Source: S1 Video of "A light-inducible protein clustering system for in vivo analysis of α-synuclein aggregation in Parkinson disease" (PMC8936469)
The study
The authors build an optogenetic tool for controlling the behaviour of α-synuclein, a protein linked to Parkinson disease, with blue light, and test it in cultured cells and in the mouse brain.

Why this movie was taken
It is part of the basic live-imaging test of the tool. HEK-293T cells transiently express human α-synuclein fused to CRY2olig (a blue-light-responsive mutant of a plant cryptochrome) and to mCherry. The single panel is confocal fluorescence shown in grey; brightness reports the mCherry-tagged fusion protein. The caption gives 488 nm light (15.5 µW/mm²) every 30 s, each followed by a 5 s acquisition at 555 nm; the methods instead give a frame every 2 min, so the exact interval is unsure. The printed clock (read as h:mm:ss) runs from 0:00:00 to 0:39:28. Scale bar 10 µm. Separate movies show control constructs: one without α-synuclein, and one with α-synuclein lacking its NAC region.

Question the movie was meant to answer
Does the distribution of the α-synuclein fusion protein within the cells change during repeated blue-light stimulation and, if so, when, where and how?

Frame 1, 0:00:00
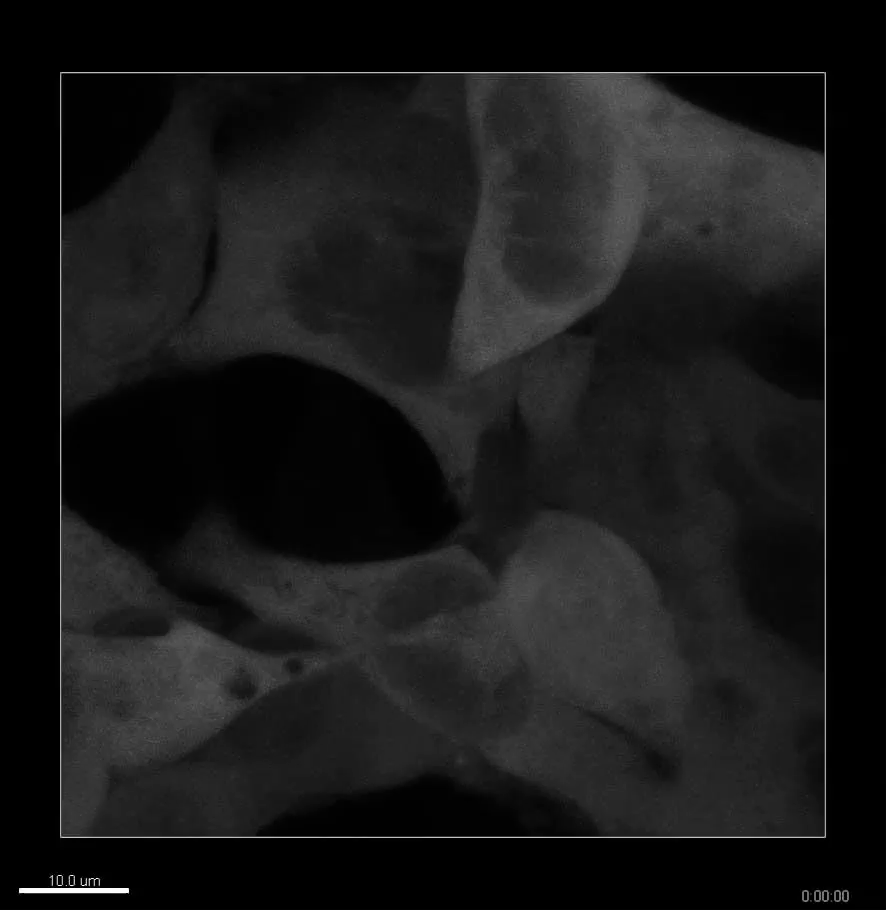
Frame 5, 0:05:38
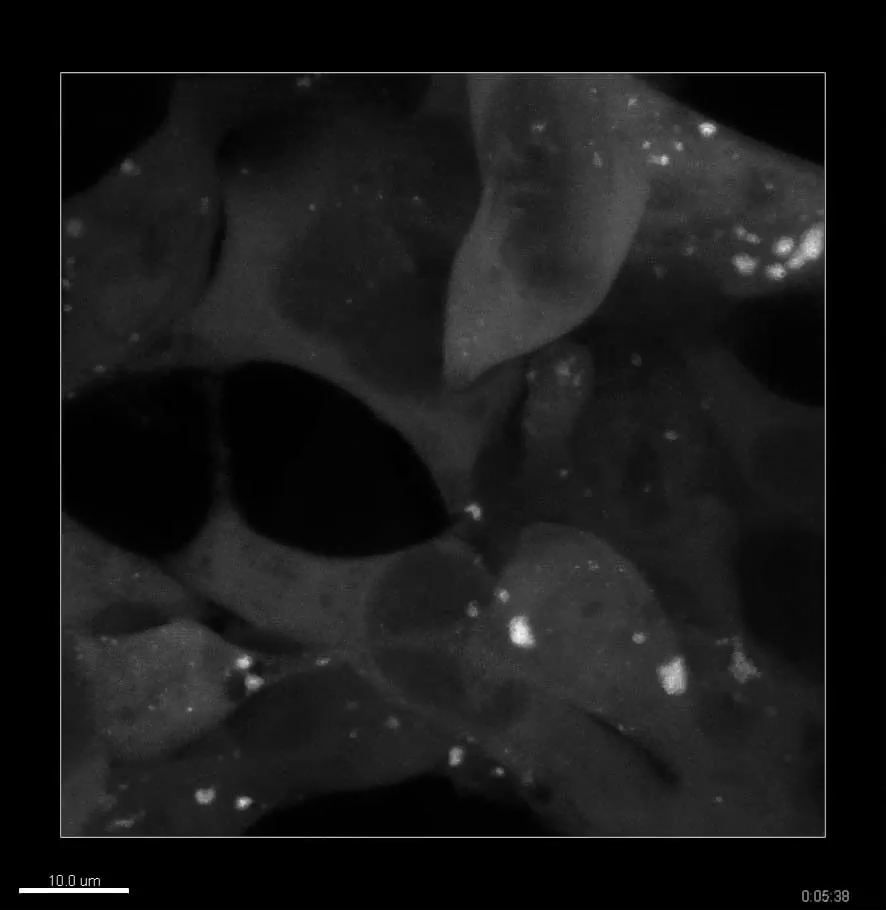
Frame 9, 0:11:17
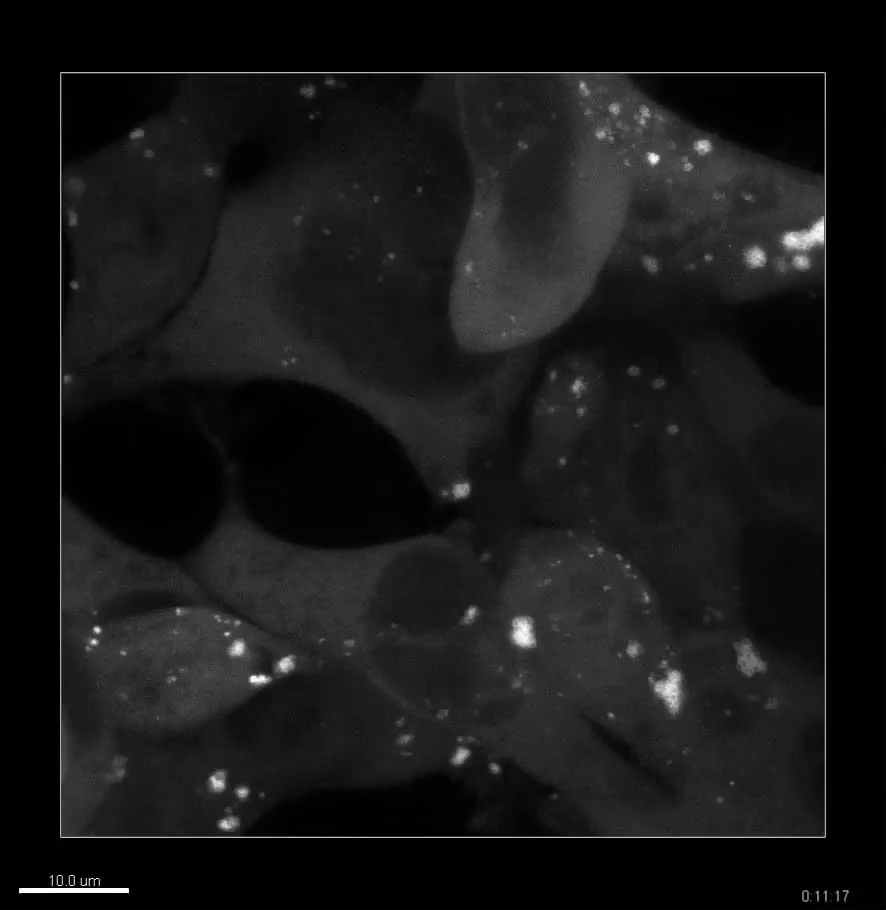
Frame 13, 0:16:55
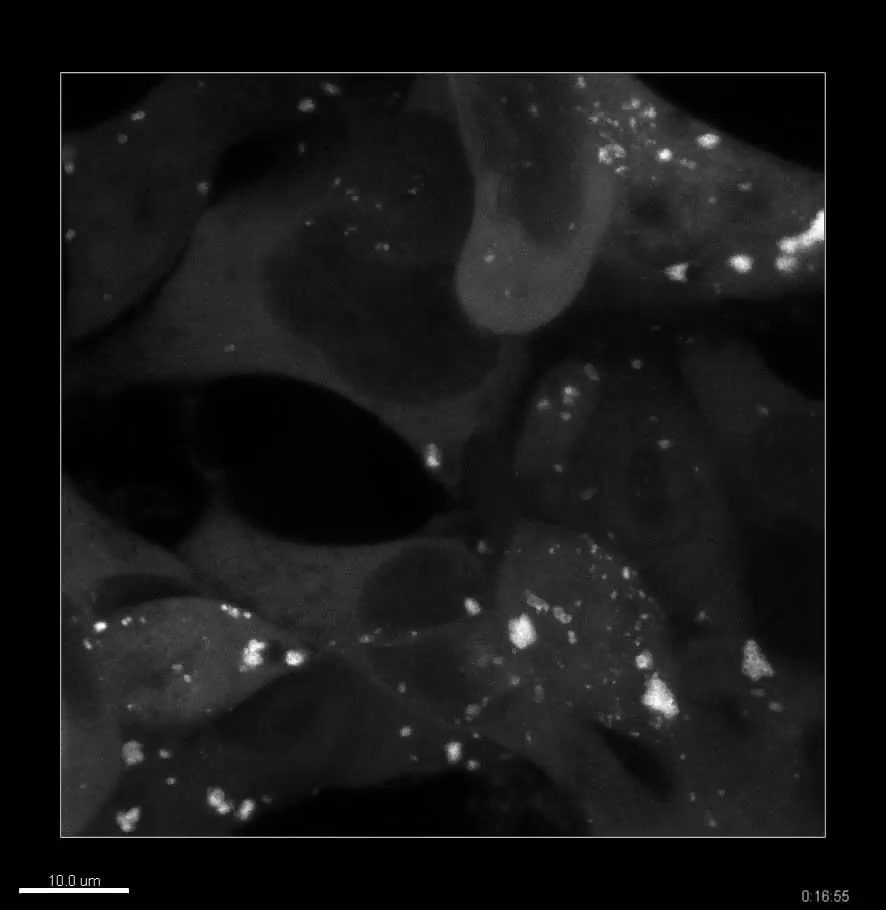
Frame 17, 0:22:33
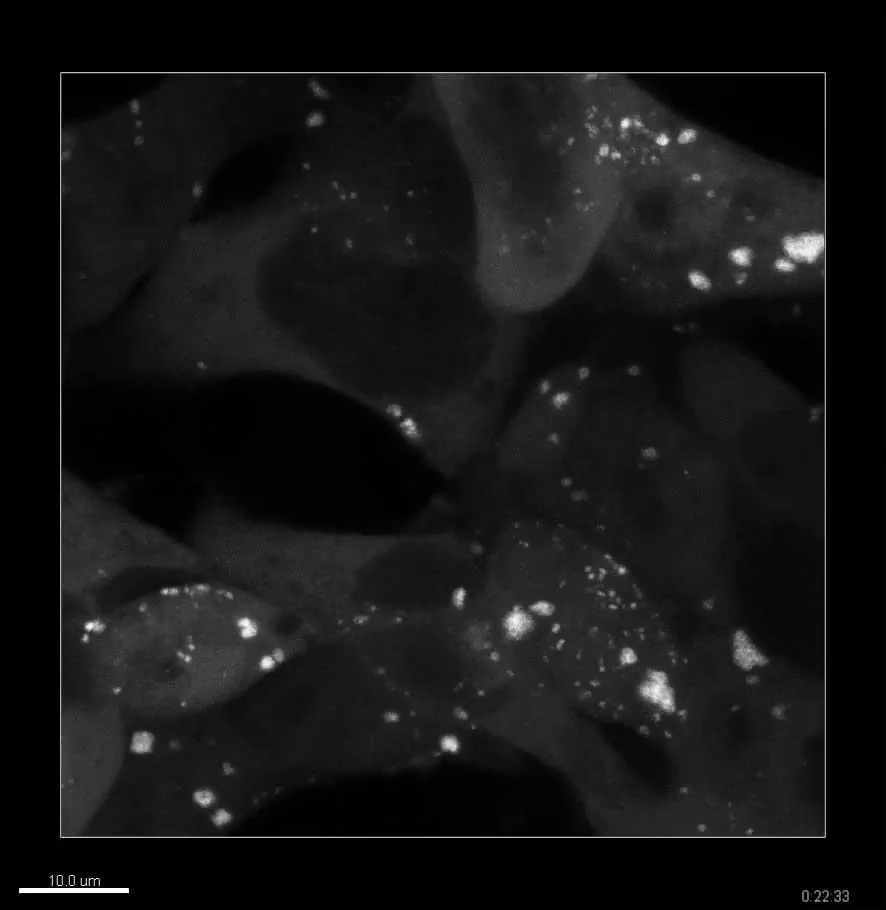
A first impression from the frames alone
The largest clusters come first; small cortical and cytoplasmic puncta follow minutes later in the same cytoplasm. Seen: the rounded cell is smooth at 0:00:00. At 0:02:49 it already has two clusters about 3 µm long at well-separated sites, with few small puncta. Numerous small puncta appear only from about 0:08 to 0:20, while both large bodies persist. The upper-right cell likewise has its group of large clusters early and more small puncta later. Established: in simple nucleation and growth, many small clusters precede a few large ones, and early large clusters drain the pool and suppress later nucleation. Inference: there may be two assembly routes, a fast one at privileged sites (an organelle, a centrosome-like site or sub-resolution pre-clusters) and a slower one dispersed or at the membrane. The large bodies apparently do not bring the diffuse pool below the threshold for the slower route. The 2:49 sampling may hide a brief small-puncta stage.

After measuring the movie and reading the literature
Biggest light-induced protein clumps mostly start early
In one movie of cells whose tagged Parkinson-disease protein clumps under blue light, eight large clumps appear within the first three minutes and few new ones start later, and in one cell dozens of small specks follow over twenty minutes; why the large ones come first is not shown.

What counts against a strong claim comes first. The order is clear in 1 of 4 cells with early large bodies, is not seen in the upper-right cell that the first reader cited, and is reversed in the only other movie of the same construct, where locally lit cytoplasm makes small puncta first. No marker identifies any site, and the first 169 s were not sampled.

In the rounded cell the observation is solid. The protein is smooth before light. At 2:49 two bodies about 3.5 µm long are present with two small puncta; small puncta then rise to 35 by 22.6 min while both bodies persist. The rise survives six detection thresholds, and saturation or drift does not explain it.

Across the field, small puncta are born from the start and birth size shows no trend. What is unusual is the timing of large births: eight in the first interval, then between two and eight in all thirteen later intervals together, depending on the rule. Large births are front-loaded, not exclusive.

Why is inferred. One idea is that early bodies fill structures already present. A test with a control gave little support: of six trackable bodies only one nearly kept its outline while brightening, one other fits ordinary growth, and some late small puncta behave the same way. In the left-low cell the first clusters lie beside dark vacuoles, and inclusions at 12 h contain endolysosomal markers, but these could be captured later. Burst nucleation with merging inside the gap is nearly as likely, and movement through a thin plane may contribute.

One part of the puzzle weakens. In the rounded cell the two bodies hold only about 5% of the initial diffuse signal at 2:49 and 9% at 11 min (one plane, bleaching not separated). Most of the pool remains, so continued nucleation under repeated light is expected and no second chemical route is needed.

The source paper plots the population trend, number rising while mean volume peaks near 6 min and dips, without discussing order within cells. Its dark controls show no aggregates. Immediate CRY2olig assembly at nuclear speckles is the nearest outside precedent. What remains is a modest new case of a known kind. Fast volumes in the first three minutes with organelle markers, in many cells, would decide.

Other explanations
1. Ordinary burst nucleation with growth and merging inside the unsampled first 169 s, then slower nucleation (about 35%). For: S4 shows small puncta first, grouping later; late puncta gather at both large bodies; the right body's growth is ordinary. Against: only 2 small puncta are left in the rounded cell at 2:49. Not excluded.
2. Objects entering a thin optical plane as cells move, giving late rim puncta or missing early ones (about 20%). For: cells change shape, dark holes change, many puncta lie at the rim. Against: counts rise over the whole field (60 to about 165), and the paper's volume-based count rises too. Needs z-stacks, not available.
3. Clusters made before the movie and out of plane (about 5%). Against: no object >1.5 µm² in frame 1; dark controls show diffuse protein without detectable aggregates.
4. Bleaching, saturation or display artefact: rejected.

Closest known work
Nearest: PMC8936469 (source, opened): same data, plots number and mean volume. Left as new: only the order within a cell, clear in 1 of 4 cells, and the front-loading of large births.
PMC5482817 (opened, passages): CRY2olig accumulates at particular nuclear sites immediately after light and colocalises with the speckle marker SC35. Same: immediate assembly at a pre-existing structure. Differs: nucleus, no α-synuclein.
PMC9457612 (opened, passages): Opto-GSK3β forms one or two centrosomal condensates. Differs: cargo, no late dispersed puncta.
PMC12221657 (opened, passages): endolysosomal and membrane proteins found near early LIPA-α-syn assemblies; proteomics, no live size order.
PMC10638290 (opened, passages): LIPA aggregates contact mitochondria only briefly and overlap poorly.
PMC9763335 (abstract only): CRY2 clusters synaptic vesicles.

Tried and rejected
Fixed outline as a general property: rejected after the control (1 of 6 large bodies; 9 of 59 late puncta do the same). "Large bodies start only at first": rejected, up to 8 later large births under the looser rule. Birth size falling with time: not found. Pre-existing signal at the sites in frame 1: inconclusive, 3-4 grey levels, none at the tested upper-right site (67 vs 68), and the higher left-low value probably reflects a cell edge. Automatic counts in S2 and S4 were dominated by texture and overlays (78 and 162 objects before light) and discarded; those movies were judged by eye. The first counting run returned nothing. Literature searches found no direct large-first match, a limited search.

